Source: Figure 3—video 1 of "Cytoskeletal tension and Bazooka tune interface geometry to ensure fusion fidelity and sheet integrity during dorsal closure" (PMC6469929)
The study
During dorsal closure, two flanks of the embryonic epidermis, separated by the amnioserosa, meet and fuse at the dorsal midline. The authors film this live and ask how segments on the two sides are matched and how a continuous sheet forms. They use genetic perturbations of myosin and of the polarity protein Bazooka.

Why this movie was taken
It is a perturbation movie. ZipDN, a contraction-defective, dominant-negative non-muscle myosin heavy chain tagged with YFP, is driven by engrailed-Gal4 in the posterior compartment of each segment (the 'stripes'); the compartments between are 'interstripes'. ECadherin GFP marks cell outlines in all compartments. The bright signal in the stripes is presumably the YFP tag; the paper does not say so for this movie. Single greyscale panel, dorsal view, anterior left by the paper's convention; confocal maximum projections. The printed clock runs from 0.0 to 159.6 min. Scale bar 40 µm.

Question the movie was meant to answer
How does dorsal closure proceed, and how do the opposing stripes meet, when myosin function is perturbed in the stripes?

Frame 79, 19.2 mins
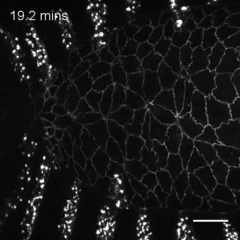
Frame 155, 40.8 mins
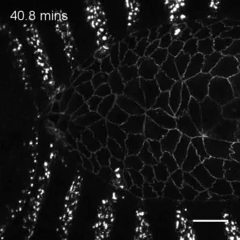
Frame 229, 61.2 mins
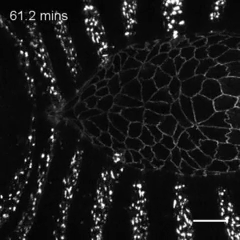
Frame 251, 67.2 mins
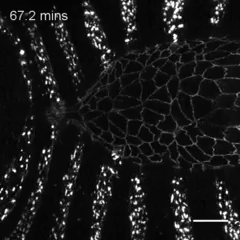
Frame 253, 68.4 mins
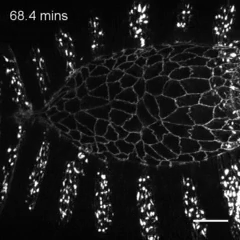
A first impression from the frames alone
Alternate ZipDN stripes differ in width and labelling, giving a two-segment rhythm. Frames: the second, fourth, sixth and eighth stripes look broader and more heavily filled with labelled clumps, while the third, fifth and seventh look narrower. The alternation is strongest on one flank, where the sixth forms a wide barrel between a slim fifth and a slim seventh, and weaker on the other. The obvious precocious groups belong to even-numbered stripes in this count: fourth on both flanks, sixth on one. Knowledge: pair-rule genes act at two-segment periodicity and early engrailed stripes are regulated differently in alternate parasegments, but by dorsal closure stripes are usually treated as equivalent. Inference: driver strength, cell number or cell shape may keep a pair-rule trace, so ZipDN dose, and hence front behaviour and matching, could differ between alternate segments. The notes treat all stripes as one class.

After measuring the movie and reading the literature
Alternate ZipDN stripes look wider, mainly one flank
In one fly embryo with myosin disrupted in segmental stripes, every second stripe is wider on one side, but only partly and unsteadily so on the other; a second mutant embryo pictured in the paper looks similar by eye, the one measurable control embryo does not, and the cause is untested.

The tests that would settle this, many ZipDN embryos scored by segment beside a neutral reporter, cannot be run on this material, and the one control test available was negative. What follows is a lead from one measured embryo.

The first reader saw broad and narrow engrailed stripes alternating in an embryo whose stripes express ZipDN. I measured width perpendicular to each stripe. On the upper flank stripes 3 to 7 at frame 300 are 13.1, 16.3, 13.0, 19.0 and 13.3 um wide, and the averaged widths keep that order at 4 of 4 times. Stripe 6 is the main contributor, 18-45% wider than its neighbours. On the lower flank the order holds at 2 of 4 times. Split by distance from the tip, the zigzag appears in 7 of 11 upper and 4 of 12 lower windows. At frame 503 it fails in every window on both flanks, and in one lower window its phase is reversed. At frames 300 and 430 the lower-flank pattern lies only near the tip, where stripe 4 carries a protruding group. At the front itself the upper-flank excess of stripe 6 is small and gone by 579.

A zigzag of five values is common by chance, and single control stripes differ from neighbours by up to 14%. Against pure chance, the flanks agree in phase early, and a second ZipDN embryo in Figure 3-figure supplement 1A looks broad at A2, A4 and A6 and narrow at A3 and A5. That comparison is by eye and was made knowing the claim; its T2 stripe does not fit, and its upper flank at the end is unreadable. Fusion order suggests our stripe 6 is A2 (inferred), so the phase agrees. These would be even parasegments, whose engrailed stripes depend on ftz rather than paired.

In the control movie, 0 of 6 flank-times zigzag, and the paper's control widths make A3 wider than A2 early, the opposite phase. So an alternating driver alone is unlikely; ZipDN dose, cell number or cell flattening remain possible and untested.

The paper pictures the unequal stripes without comment, plots widths by segment only in controls, and pools central ZipDN stripes. The nearest paper opened, PMC5035143, covers early expression, leaving width parity at dorsal closure as the only possible novelty. I give a real parity difference about 45%, against 38% for irregular variation along a gradient, and 25% to the specific claim that ZipDN reveals it.

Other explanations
(1) Irregular stripe-to-stripe variation plus an anterior-posterior gradient, about 38%. For: 12 of 23 windows fail; single control stripes differ by up to 14% from neighbours (lower frame 501: 9.0, 12.5, 13.9, 11.8, 11.9 um), like most lower-flank effects; five random distinct values zigzag about 27% of the time (arithmetic). Against: stripe 6 on the upper flank is 18-45% wider than its neighbours at all four times, and the second embryo looks similar.
(2) View, depth or curvature, about 10%. For: brightness shifts along the axis and the flanks roll into view. Against: depth should vary smoothly along the axis, not between neighbours. Not corrected for.
(3) A driver difference common to enGal4 embryos, about 7% as sole cause. Against: control upper frame 501 brightness 92, 98, 97, 84, 104 and widths 12.3, 11.8, 12.1, 12.9, 12.3 um; the paper's control leading-edge widths show A3 wider than A2 and A4 early, opposite to the phase here, and a smooth rise from T3 to A4 at fusion. Actin GFP may be a less sensitive reporter than YFP clumps (inference).

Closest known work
Nearest opened: PMC5035143 (passages): odd and even engrailed stripes are set up by different pair-rule inputs (prd versus ftz). Same two-segment rhythm, but at early stages and in expression. Left as new, if real: stripe-width parity at dorsal closure under ZipDN. PMC6469929 (source, passages and figures): segment-specific control widths; no parity and no per-segment ZipDN data. PMC2882433 (passages): mixer and intercalating cells alter stripe make-up during dorsal closure; no alternation in the passages read. PMC5056698 (not opened, search abstract only): Ftz/Ftz-F1 activate engrailed; early regulation.

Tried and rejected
Steady alternation on both flanks: not found (4 of 12 lower windows). Wider fusing front for stripe 6: weak at frame 298, about 1 um at 430, gone at 579. Mean-brightness alternation on the lower flank: not convincing. Alternating driver strength in all enGal4 embryos: not supported by one control embryo. Baz GFP, Baz-delta, Baz RNAi and NLS RFP movies: too few whole stripes to test parity. Precocious tips against parity: not tested; three groups in one embryo are too few. Four of the searches found no paper on engrailed-stripe parity at dorsal closure, matching titles and abstracts only.

